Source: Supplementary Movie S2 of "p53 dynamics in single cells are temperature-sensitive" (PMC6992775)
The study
The authors keep human reporter cells at fixed temperatures from 33 °C to 41 °C, with or without 10 Gy X-rays to damage DNA, film them by fluorescence microscopy and measure nuclear p53 in single cells.

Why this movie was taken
It belongs to a group (Movies S1-S6) covering cells at 33, 35 and 37 °C. The caption and frames give no condition. From the file order it is probably the 33 °C pair and the irradiated member, but both temperature and irradiation are unsure. Cells are A549 lung carcinoma cells stably expressing p53 fused to the yellow fluorescent protein mVenus, held at the temperature for 14 h beforehand. Single panel; green is taken to be p53-mVenus (brighter means more p53). The nuclear marker H2B-mCerulean is not evident in the frames supplied. 20x objective, one image every 15 min; 97 frames fit the stated 24 h. No clock or scale bar.

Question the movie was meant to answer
How does the nuclear p53 level in individual cells behave over a day at this temperature?

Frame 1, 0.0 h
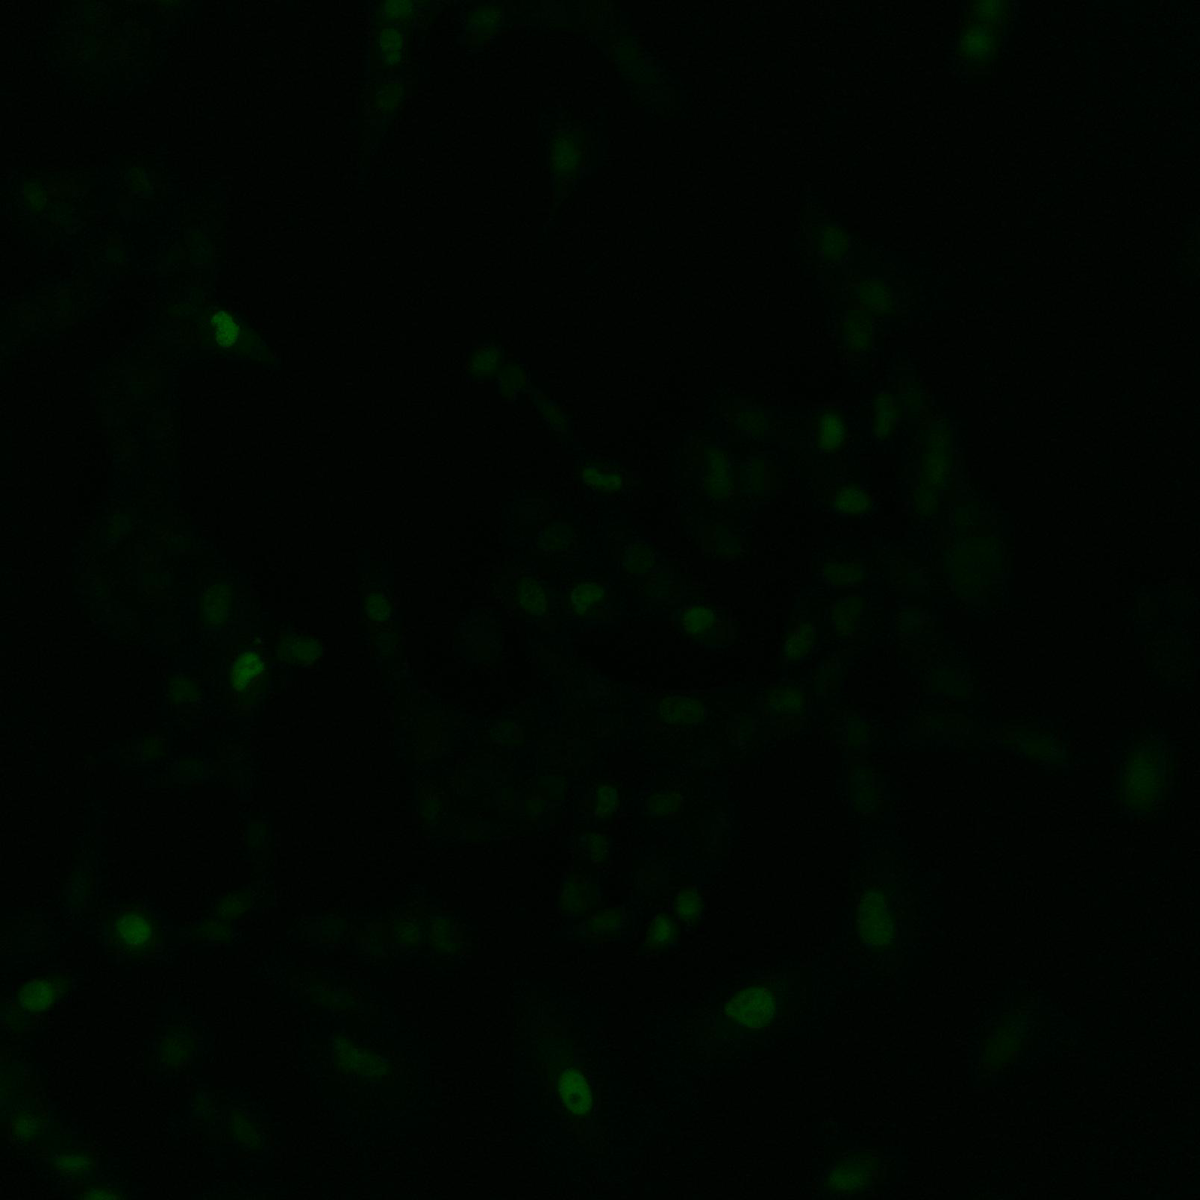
These A549 lung carcinoma cells carry p53 fused to mVenus, so nuclear brightness reports how much tagged p53 each cell holds. From other work, A549 cells have wild-type p53 and make it continuously, but the ubiquitin ligase MDM2, itself a p53 target, marks it for rapid destruction and keeps it scarce. DNA breaks activate ATM, which frees p53 from MDM2; p53 then rises, induces more MDM2 and is pulled down again, often in pulses of about five to six hours at 37 °C. Temperature could alter any of these steps, and that is what a day of filming is meant to test.

At the start most cells hold little p53: their nuclei barely stand out from a faint cytoplasm, as expected if degradation is keeping pace with synthesis. A scattered minority hold much more, and in the clearest of these p53 fills the nucleoplasm but spares a dark spot, probably a nucleolus. Neighbours under the same conditions differ severalfold by eye, which could reflect unequal reporter expression, spontaneous damage during replication, or an early response to X-rays if these cells were irradiated. One frame cannot separate these, nor reveal the temperature; the timing of later changes may help.

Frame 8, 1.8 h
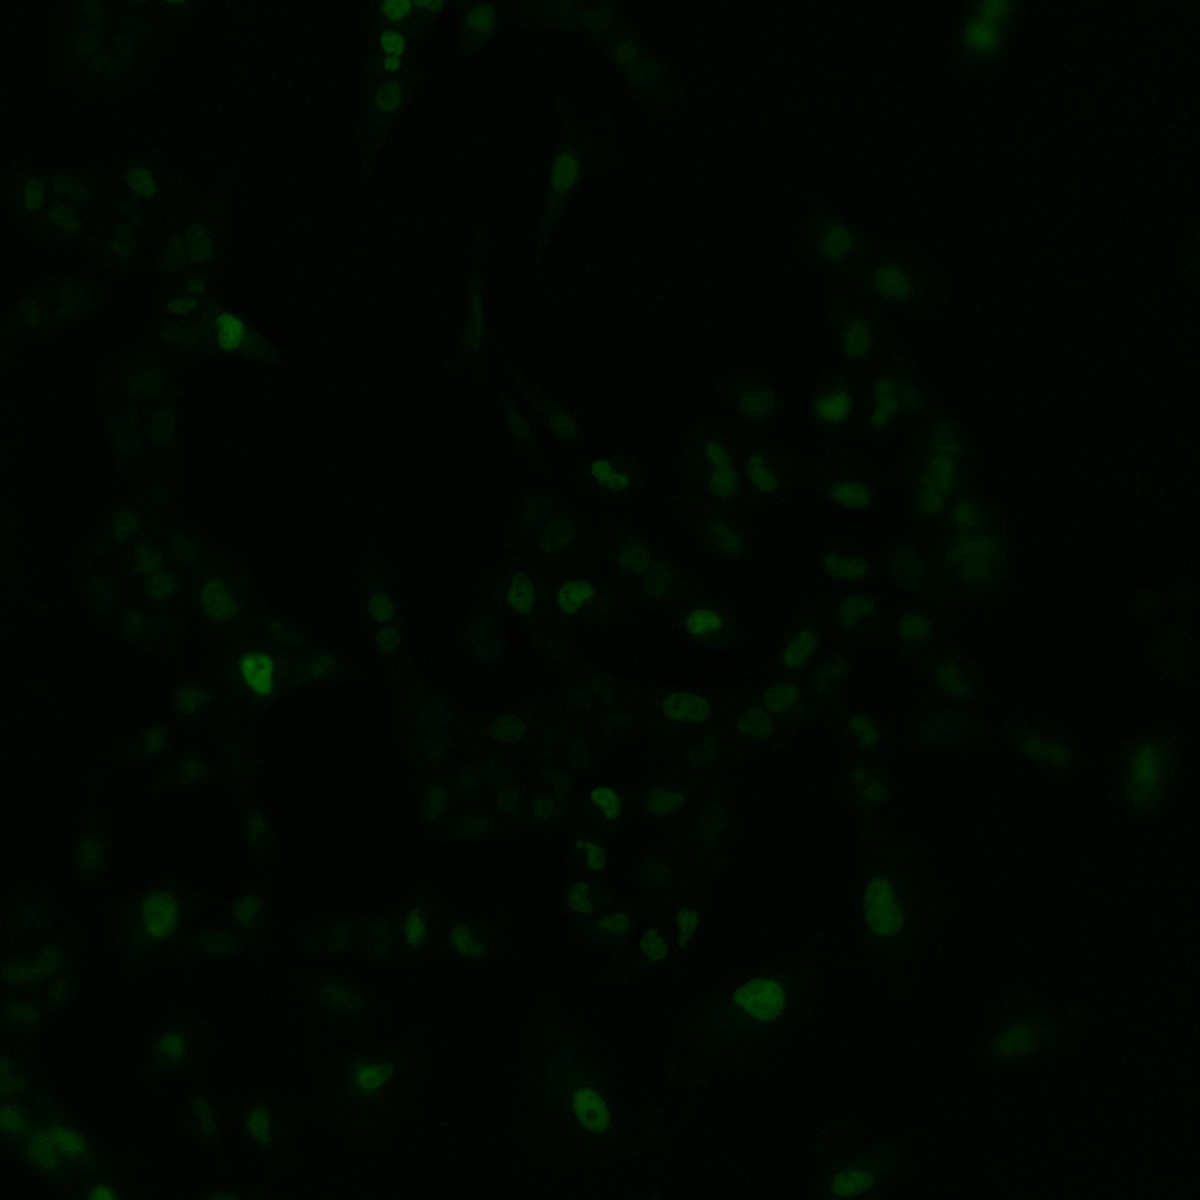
P53 is accumulating in the nuclei of most cells at about the same time. Many cells whose nuclei barely stood out from the cytoplasm now have distinct, p53-filled nuclei, especially in the crowded central and left-hand groups. The gain is gradual: it is clear by about 1 h and still present at 1.8 h. Focus also sharpens, which exaggerates the contrast, but probably does not explain so widespread a gain.

Such a shared rise favours a common trigger over scattered spontaneous damage and fits the early response to X-rays, though it does not prove irradiation. If so, ATM signalling has probably slowed MDM2-driven destruction, so continuing synthesis builds p53 up over an hour or more. The initially brightest cells change less, so their excess probably reflects a high starting level. Cells still differ severalfold, and no coordinated fall is visible yet, so MDM2 feedback has not clearly caught up.

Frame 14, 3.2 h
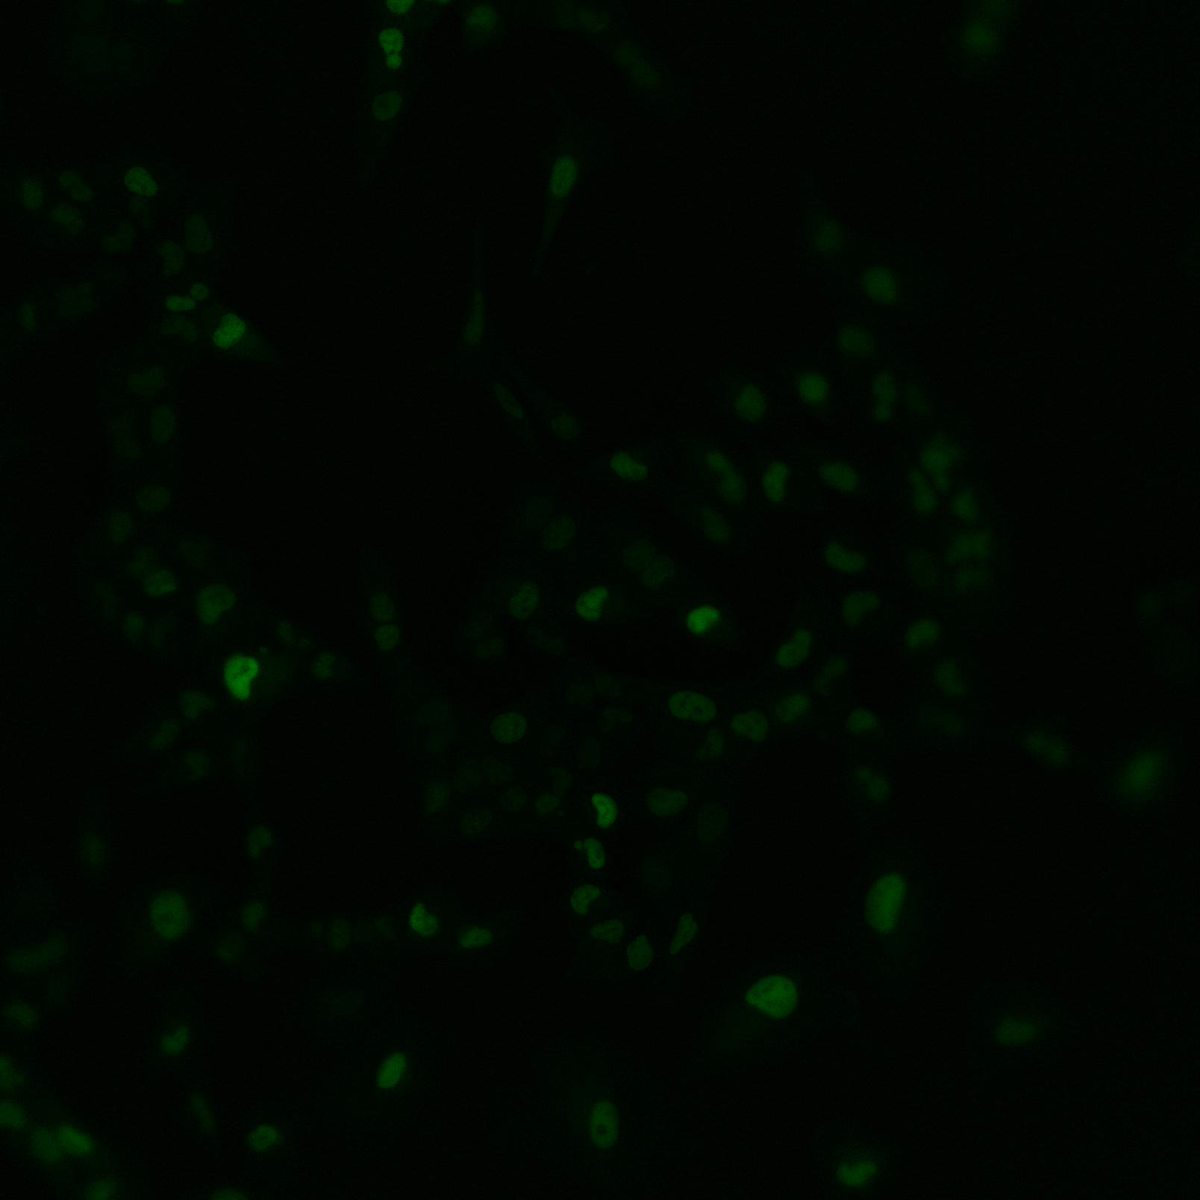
P53 is still accumulating in the nuclei of most cells, but more slowly. A typical nucleus gains about a fifth between 1.8 and 3.2 h, after gaining over 40% in the previous hour and a half; more than half the cells gain clearly and very few lose. The brightest left-hand cell and the brightest nucleus of the central group each gain about 40%, and the lower central chain also fills further. Sharper focus in parts of the field could account for some of this, so the increases in the dimmest cells are uncertain.

The slowing means that destruction is catching up with synthesis, probably because newly made MDM2 is starting to offset damage signalling, though MDM2 is not visible here. In other work at 37 °C, the first p53 peak after irradiation comes within a few hours; a cooler dish might delay the fall, but 3.2 h is too early to judge. One isolated lower cell, whose nucleus carries a single large nucleolus, has dimmed since 1.8 h, but its neighbours do not follow, so no shared decline has begun. Bright and dim cells largely keep their ranking, which suggests lasting differences in expression.

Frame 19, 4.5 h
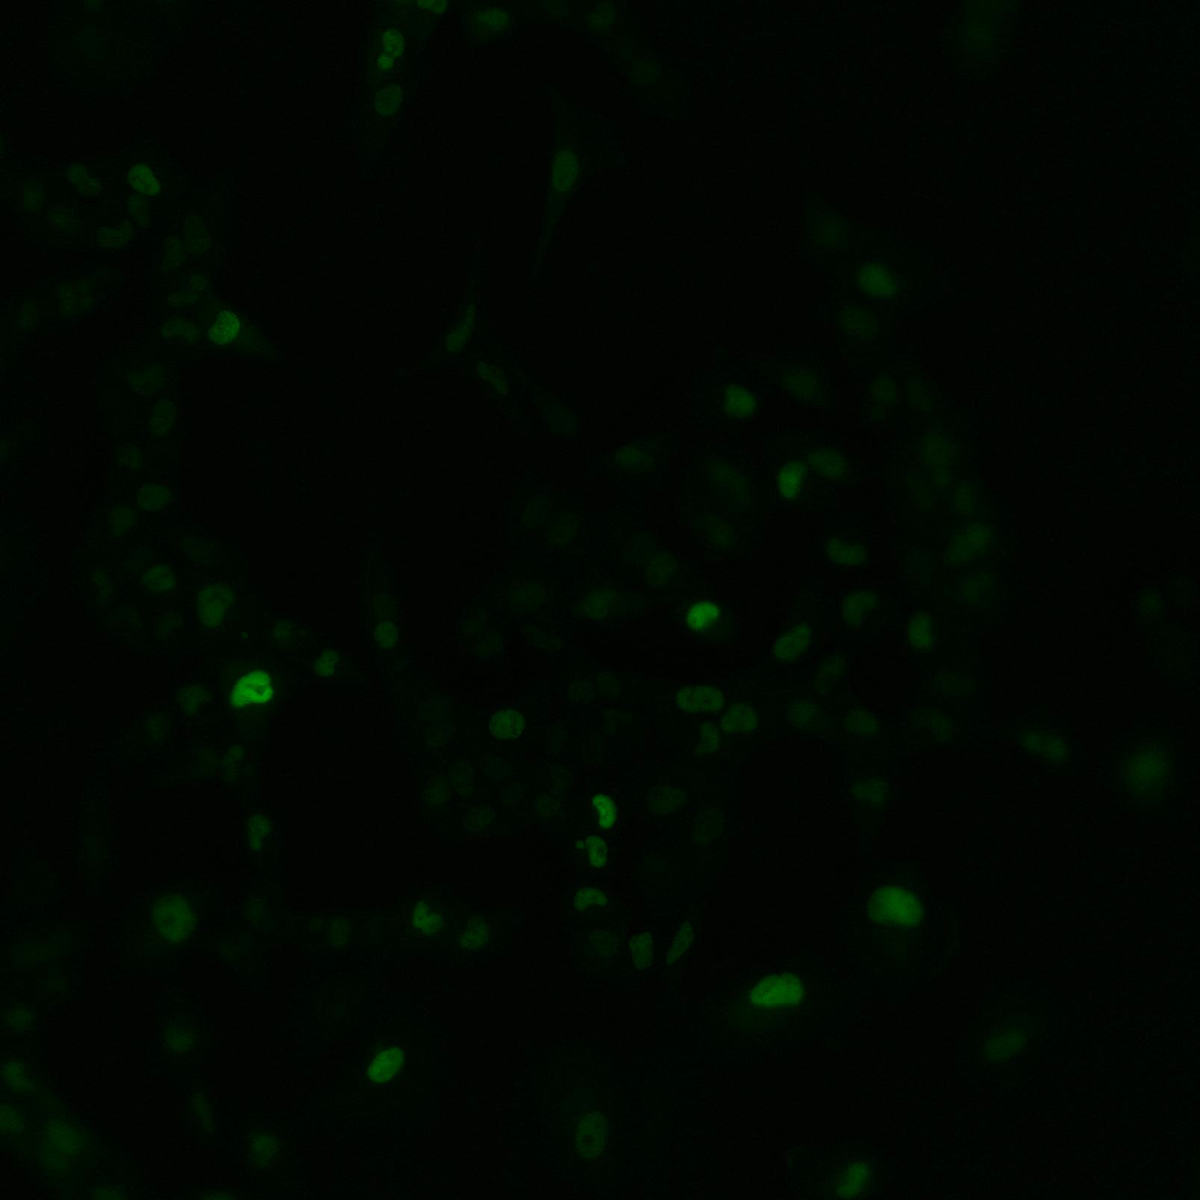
P53 control splits the population: about a third of the cells now lose p53, the first decline spread across the field, while others are still building it up. The fall is gradual and not simultaneous: a bright cell at the upper edge of the central group fades from about 3.5 h, while another bright cell deeper in that group drops mainly after 3.8 h. Several cells in the right-hand group also dim. Softer focus there exaggerates the loss, but p53 also falls in cells that remain fairly sharp.

This is what delayed MDM2 feedback would produce: p53 induces MDM2, which then clears p53 within an hour or so. Photobleaching is unlikely, because neighbours diverge. The brightest left-hand cell, the top of the lower central chain, an oval-nucleus cell at the lower left and the two large lower-right cells all gain p53, the large pair by roughly 40-60% since 3.2 h. In these cells synthesis still outruns destruction, perhaps because expression is stronger, damage signalling greater or feedback later. The ranking noted at 3.2 h is therefore less stable than it seemed. The timing resembles a first pulse after irradiation, but does not identify the temperature.

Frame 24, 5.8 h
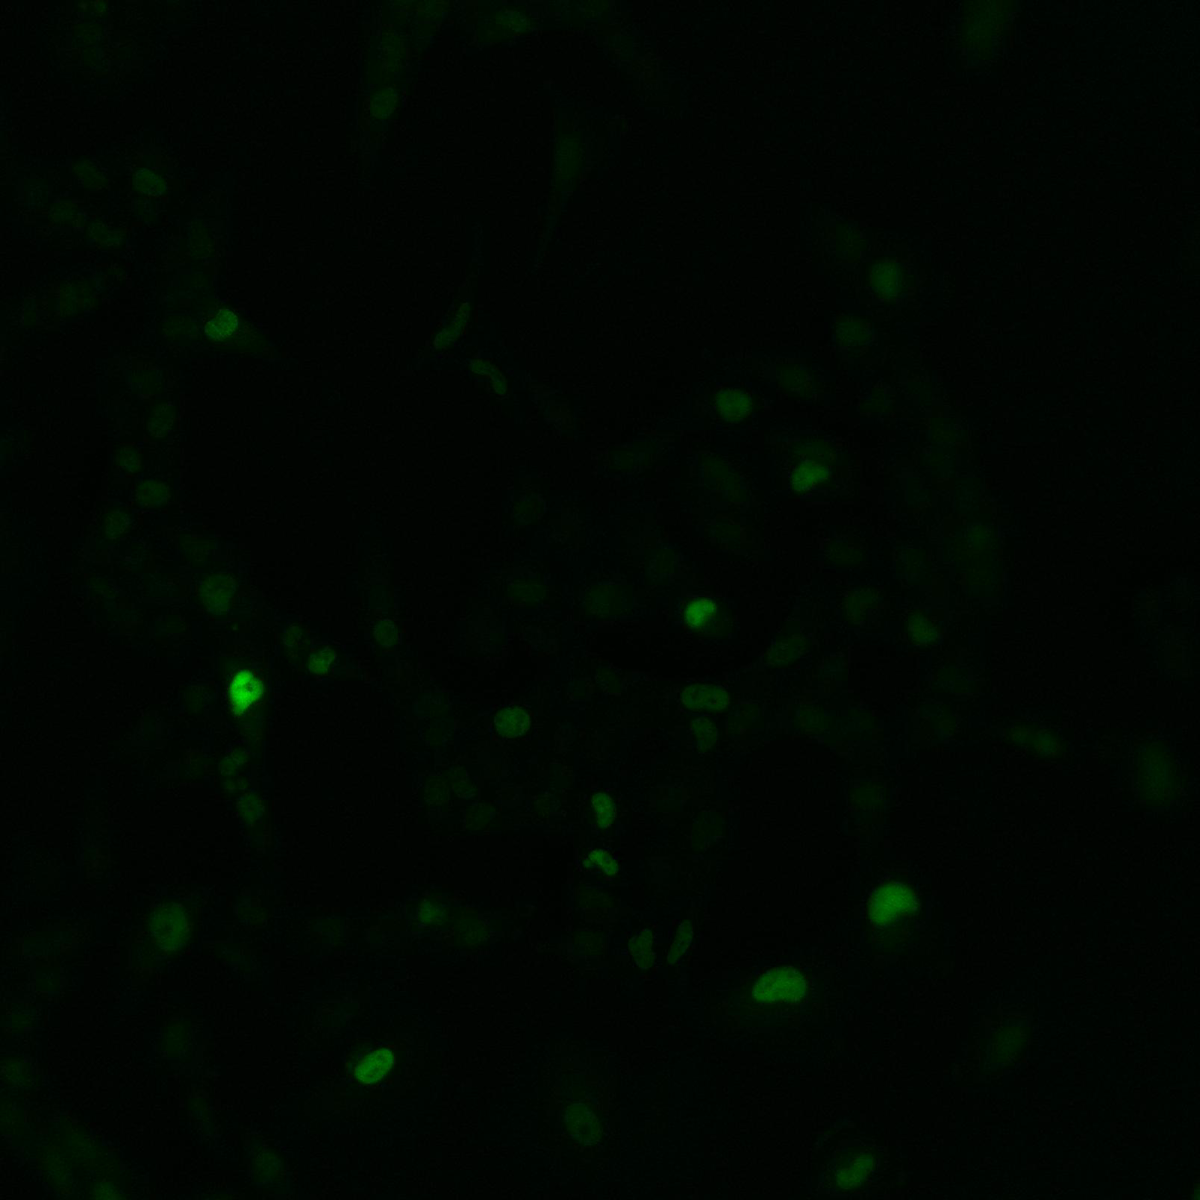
Destruction of p53 now outpaces synthesis in many cells, so the decline deepens: nearly half of the nuclei lose p53 and few gain, and many in the central and right-hand groups fade almost to their faint cytoplasm. The clearest case is the third cell down the lower central chain, which loses most of its p53 between 4.5 and about 5.2 h while the cell just above stays bright. Such a local loss is hard to blame on focus or bleaching. It implies rapid turnover, probably by MDM2-driven degradation. Softer focus adds to the apparent loss in the right-hand group and the upper spindle-shaped cell. The isolated lower cell with the large nucleolus is now down to about half its early level.

A few strongly labelled cells do the opposite. The brightest left-hand cell adds about two thirds to its p53 since 4.5 h, and the upper large lower-right cell and the oval-nucleus cell at the lower left keep gaining; the lower large cell is level. Their first accumulation is thus longer and larger, perhaps because expression is stronger or feedback slower. The top cell of the chain, high at 4.5 h, now dims modestly, so it may be a late responder. The population is leaving a first peak at uneven rates; no shared second rise has begun.

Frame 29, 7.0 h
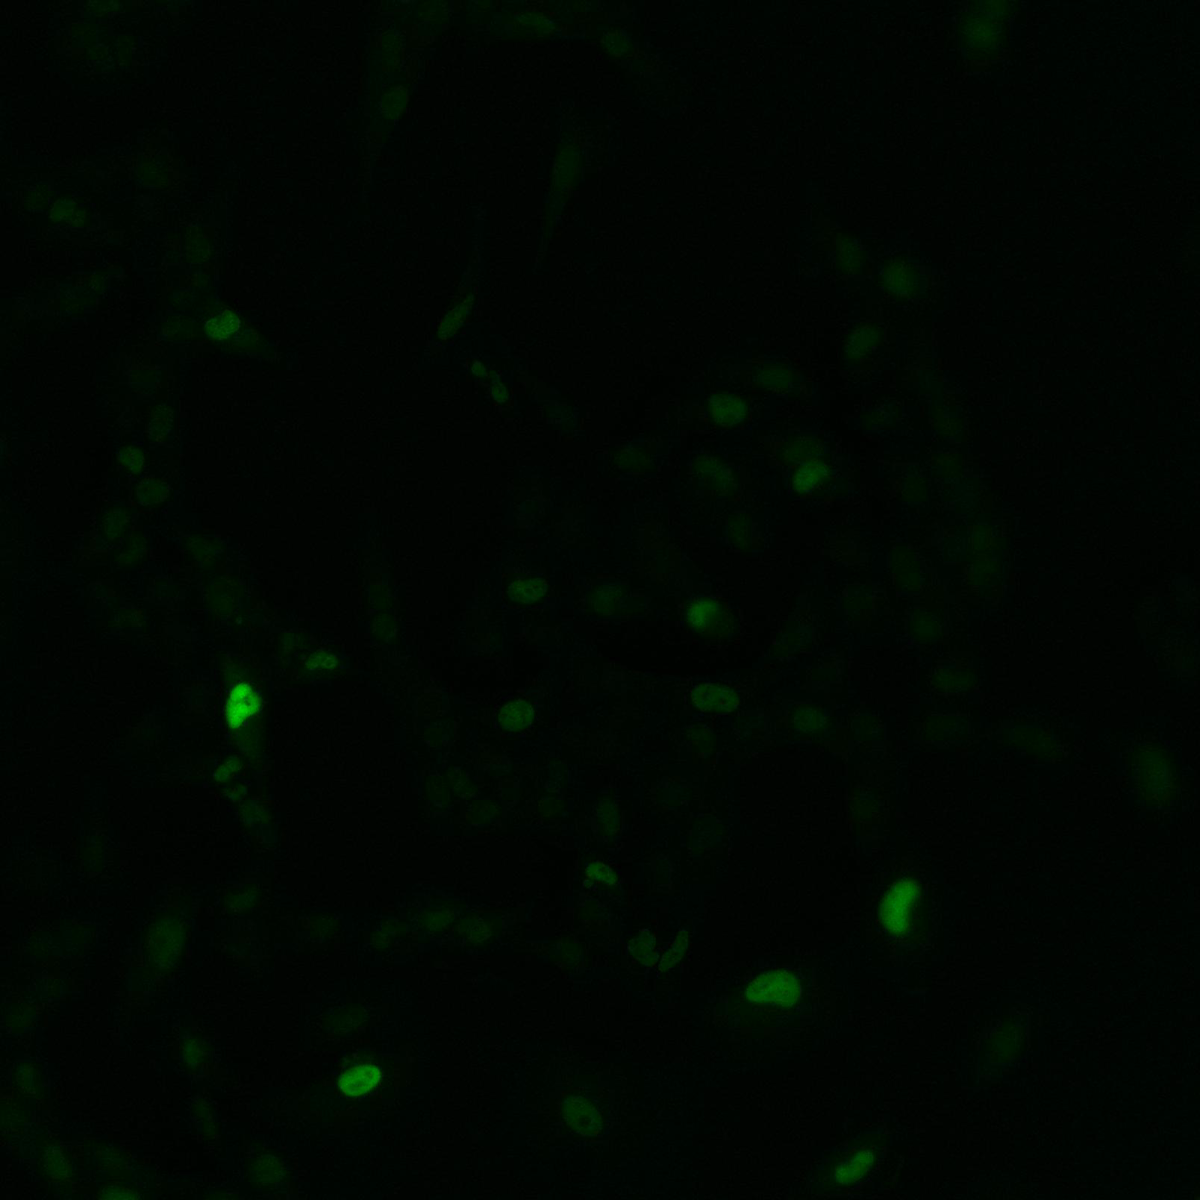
P53 in the population reaches the bottom of its first decline, near 6.3 h, and control becomes less synchronous: some cells are still clearing their first accumulation while others begin to build p53 up again. The top cell of the lower central chain, which had only started to dim, loses most of its p53 between 5.8 and about 6.5 h. This supports its being a late responder, with MDM2-driven destruction probably overtaking synthesis about an hour later than in the third cell down. The cell between them dims only slightly. The brightest nucleus of the central group also begins to fall, by about a third, and so does the large nucleus at the left end of the lower row.

Meanwhile, p53 rises gradually in a few central-group nuclei, most clearly one near its left edge, which may be entering a second pulse as MDM2 wanes while damage signalling persists. The largest first accumulations are only now cresting: the brightest left-hand cell stops gaining, the upper large lower-right cell peaks at about four times its starting level, and the oval-nucleus cell at the lower left still gains. The delay before feedback takes hold therefore differs by several hours between cells.

